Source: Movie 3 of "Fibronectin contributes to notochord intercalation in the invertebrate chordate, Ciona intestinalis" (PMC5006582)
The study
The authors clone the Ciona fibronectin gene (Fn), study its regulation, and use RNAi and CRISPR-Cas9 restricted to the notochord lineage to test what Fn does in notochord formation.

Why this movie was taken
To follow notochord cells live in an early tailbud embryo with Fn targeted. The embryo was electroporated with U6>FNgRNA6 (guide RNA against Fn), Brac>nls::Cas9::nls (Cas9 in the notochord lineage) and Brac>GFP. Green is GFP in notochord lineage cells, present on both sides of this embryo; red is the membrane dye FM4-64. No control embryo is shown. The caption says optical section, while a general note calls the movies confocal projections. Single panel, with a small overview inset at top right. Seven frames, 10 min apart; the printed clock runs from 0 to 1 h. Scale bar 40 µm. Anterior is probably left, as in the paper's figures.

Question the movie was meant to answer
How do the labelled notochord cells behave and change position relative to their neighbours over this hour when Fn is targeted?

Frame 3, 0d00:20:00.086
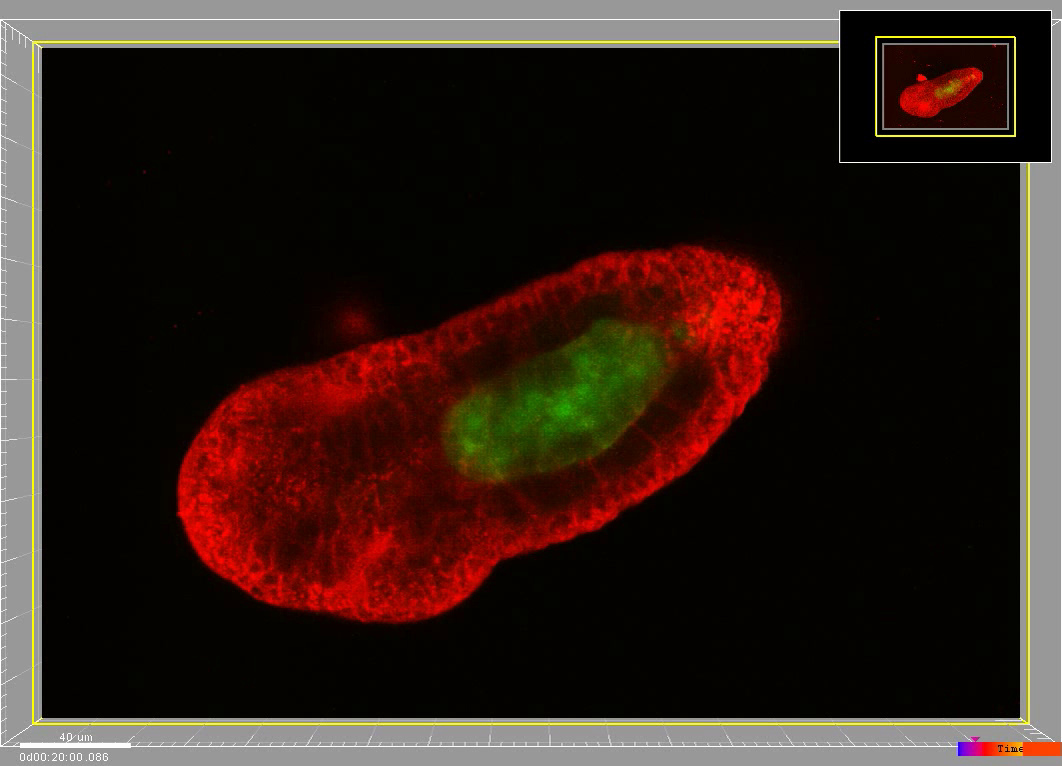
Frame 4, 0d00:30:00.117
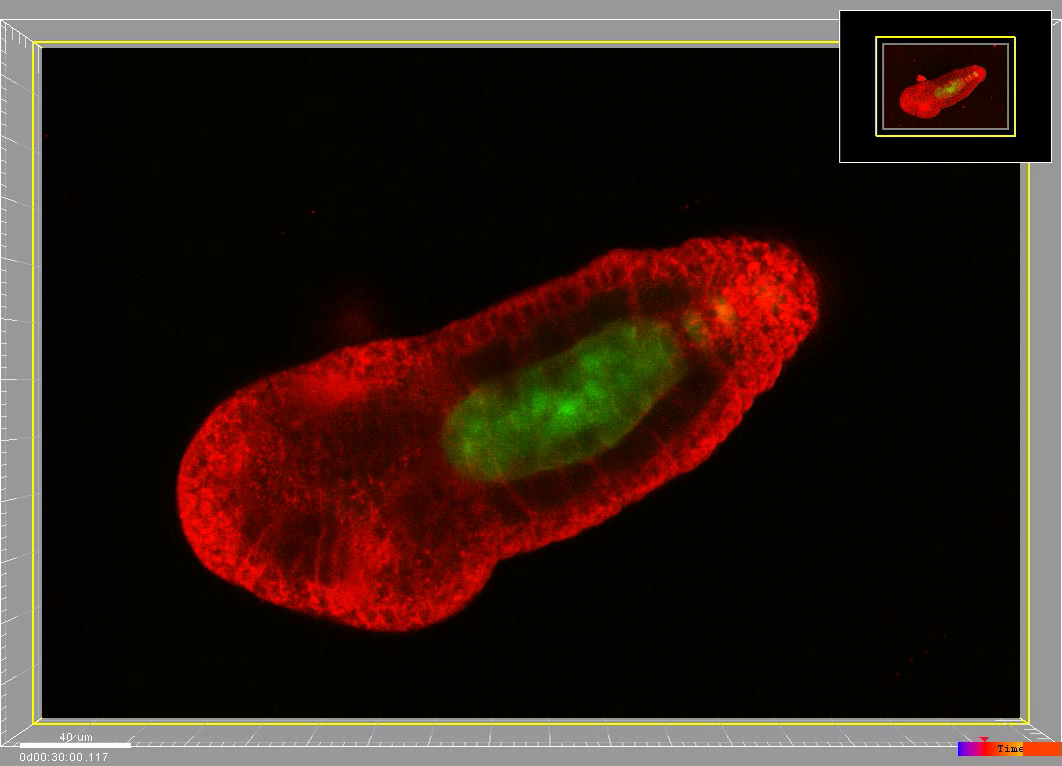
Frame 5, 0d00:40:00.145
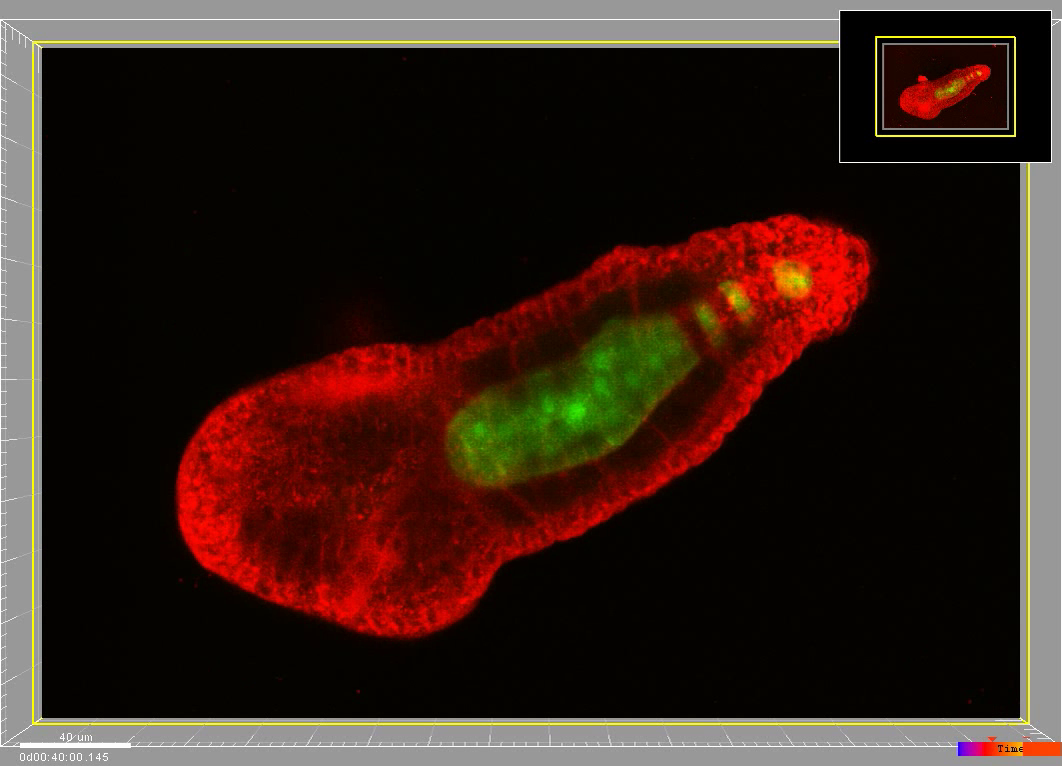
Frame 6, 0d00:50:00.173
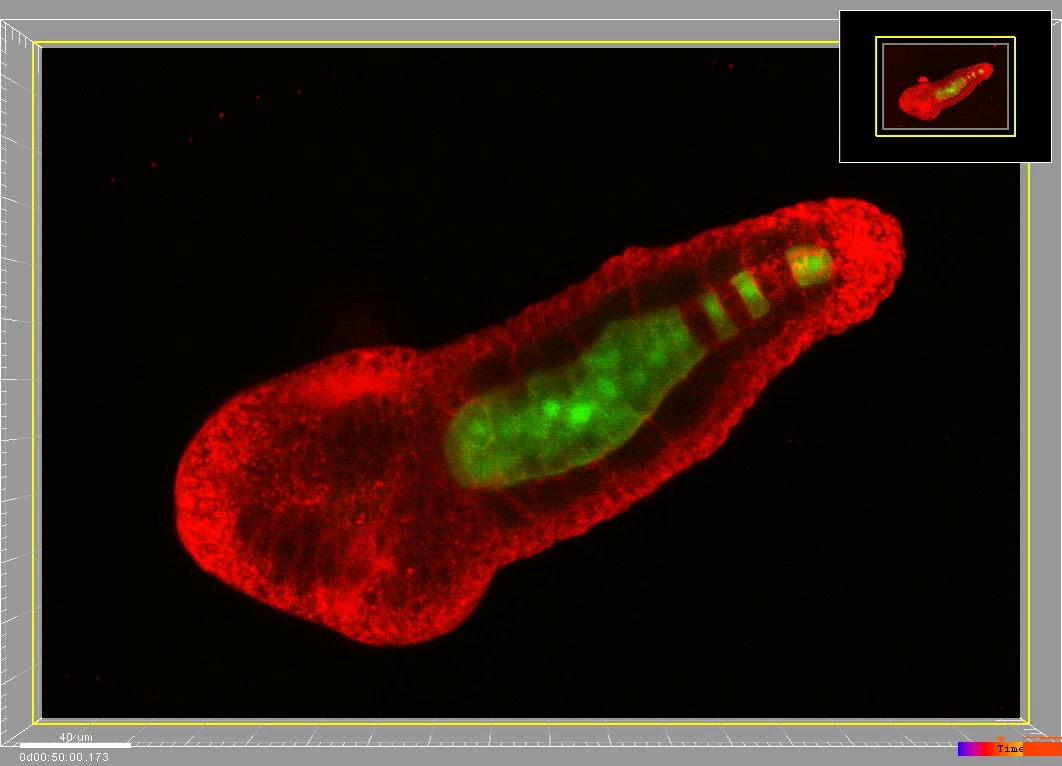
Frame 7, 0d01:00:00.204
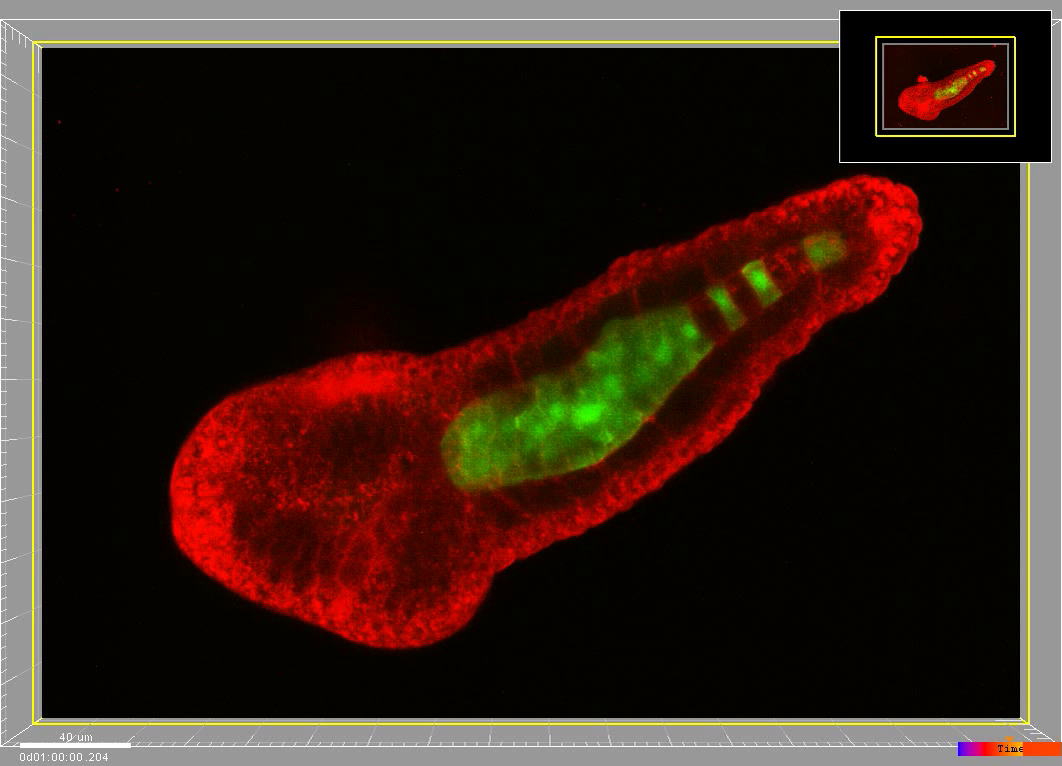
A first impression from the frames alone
Labelled and unlabelled cells alternate in the file, while the mass is almost wholly labelled. Seen: two GFP-positive plates are separated from the mass and from each other by dark, FM4-64-bounded compartments of similar width. A longer dark stretch then leads to the terminal labelled cell. Inference: if the secondary lineage took up plasmid on one side only, the alternation is the trace of left-right interdigitation. It would also put unedited, possibly Fn-secreting neighbours against edited cells, so the file could be rescued non-autonomously. The embryo was described as labelled on both sides, which the file does not obviously match.

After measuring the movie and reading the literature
Tail-tip notochord file mixes labelled and unlabelled cells
In this one sea-squirt embryo the thick front part of the notochord looks green throughout, while the thin rear part is a single row in which about four unlabelled cells sit among three or four labelled ones, most simply because only part of the rear lineage took up or expressed the DNA.

The Ciona notochord is built from 40 cells that squeeze between one another into a row. Most come from the primary lineage; about eight at the tail tip come from the secondary lineage (established knowledge). In this one Fn-targeted embryo a broad mass, green across about 96% of its fitted outline (inference), is followed by a thin row.

What cannot be tested comes first: which side each cell came from, which cells are edited, and whether Fn is present. The movie has no control, and the tip is hidden before frame 4.

The observation holds in all three frames, 5-7, and begins in frame 4. In frame 7 the order behind the mass is dark 7.9, green 7.2, dark 6.8, green 9.4, dark 13.7, green 14.8 µm. In frames 6-7 gap green matches flanking tissue, about 10, against 98-213 in plates; frame 5 is less clean. Gaps have walls and nucleus-like centres in the same cylinder, so they are cells. One correction: the long dark stretch contains an internal membrane in frames 6-7 and is probably two cells. That gives four dark and three or four green cells, close to the expected eight.

One-sided uptake is plausible: the split fits, and Movie 4 shows dark wedges along one flank. But other clonal mosaics give the same ratio, the terminal cell's brightest label lies opposite to that of the plates, and the alternation is no stronger than chance, 37% for four and four and 20% for four and three. The caption's 'bilateral' is not contradicted if only the secondary cells are mosaic (inference).

Rescue by Fn from unedited neighbours is unsupported. In unilateral embryos labelled cells face unlabelled partners, yet the authors report failed protrusions, and Fig. 4c's inset shows at least three consecutive labelled posterior cells in a file. Neither is decisive: GFP does not report editing, and one of six clones was mutant.

The pattern needs no Fn loss. The paper's Bra:GFP control shows bright cells interleaved with unlabelled or dim ones, and the nearest paper, PMC2966392, reports EGFP-positive and -negative cells in line in 126 control embryos. The source paper reports good posterior intercalation and suggests secondary lineage or tail taper, but does not describe this movie's alternation.

Best reading: ordinary electroporation mosaicism. What remains is a caution: this file is only about half labelled, so it is weak evidence that targeted secondary cells intercalate without Fn. Unlabelled cells might still carry the other plasmids.

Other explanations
(1) Gaps are extracellular space or non-notochord cells: about 0.03. Against: walls, nucleus-like centres, same cylinder, fitting count. For: no independent marker.
(2) Focus, display or bleed-through artefact: about 0.03. Against: plates 98-213 beside gaps at background in frames 6-7, same order in frame 5. FM4-64 brightness obscures the tip in frames 3-5.
(3) Plasmid present but reporter silent or delayed in some cells: about 0.15, a sub-case of mosaicism. GFP absence does not prove absence of Cas9 and guide. The gaps do not fill in over about 30 min.
(4) Non-autonomous rescue by secreted Fn: about 0.07. Against: in unilateral embryos labelled cells face unlabelled opposite cells, yet the authors report protrusions that fail and retract; the Fig. 4c yellow inset shows at least three consecutive labelled posterior cells in a file in 1 targeted embryo. Neither is decisive: GFP-positive is not Fn-null (1 of 6 clones mutant).
(5) Secondary lineage or tail taper tolerates Fn loss: about 0.5 as the cause of file formation; these are the authors' own two explanations, untested here. Incomplete editing or ordinary posterior timing remains open.

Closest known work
Nearest: PMC2966392 (Eph, opened at passages). Mosaic transgene expression in the Ciona notochord; in 126 of 126 EGFP-only controls EGFP-positive and -negative cells were coin-shaped and aligned linearly. Same: mixed single file. Differs: no Fn targeting, no primary/secondary contrast in the passages read.
PMC5006582 (source, opened): same reporter, posterior file, secondary-lineage suggestion, and a control panel with interleaving (MOESM6 A); does not count or discuss the order.
PMC4892338 (review, opened at passages): single-file rod of 40 cells by neighbour exchange; not this mosaic.
PMC7661463 (opened, no match to the terms). Work on left-right order that I recall was not found in the search and is not used.
Left as new: only the description of one Fn-targeted embryo whose mass looks wholly labelled while about half of the posterior file is unlabelled.

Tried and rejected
Gaps dim rather than unlabelled: rejected for frames 6-7; frame 5 is less clean, first gap 16.5 against flanks 12.2 and 9.8. Long gap as one cell or empty: internal ridge and two centres in frames 6-7, not resolved in frame 5. Alternation beyond chance: not supported (0.37 or 0.20). Side of origin from lateral GFP displacement: plates agree, terminal cell opposes, inconclusive. Movie 4 left-right split with one fixed midline fails when the embryo tilts, notably frames 11-12. Literature searches found nothing closer.

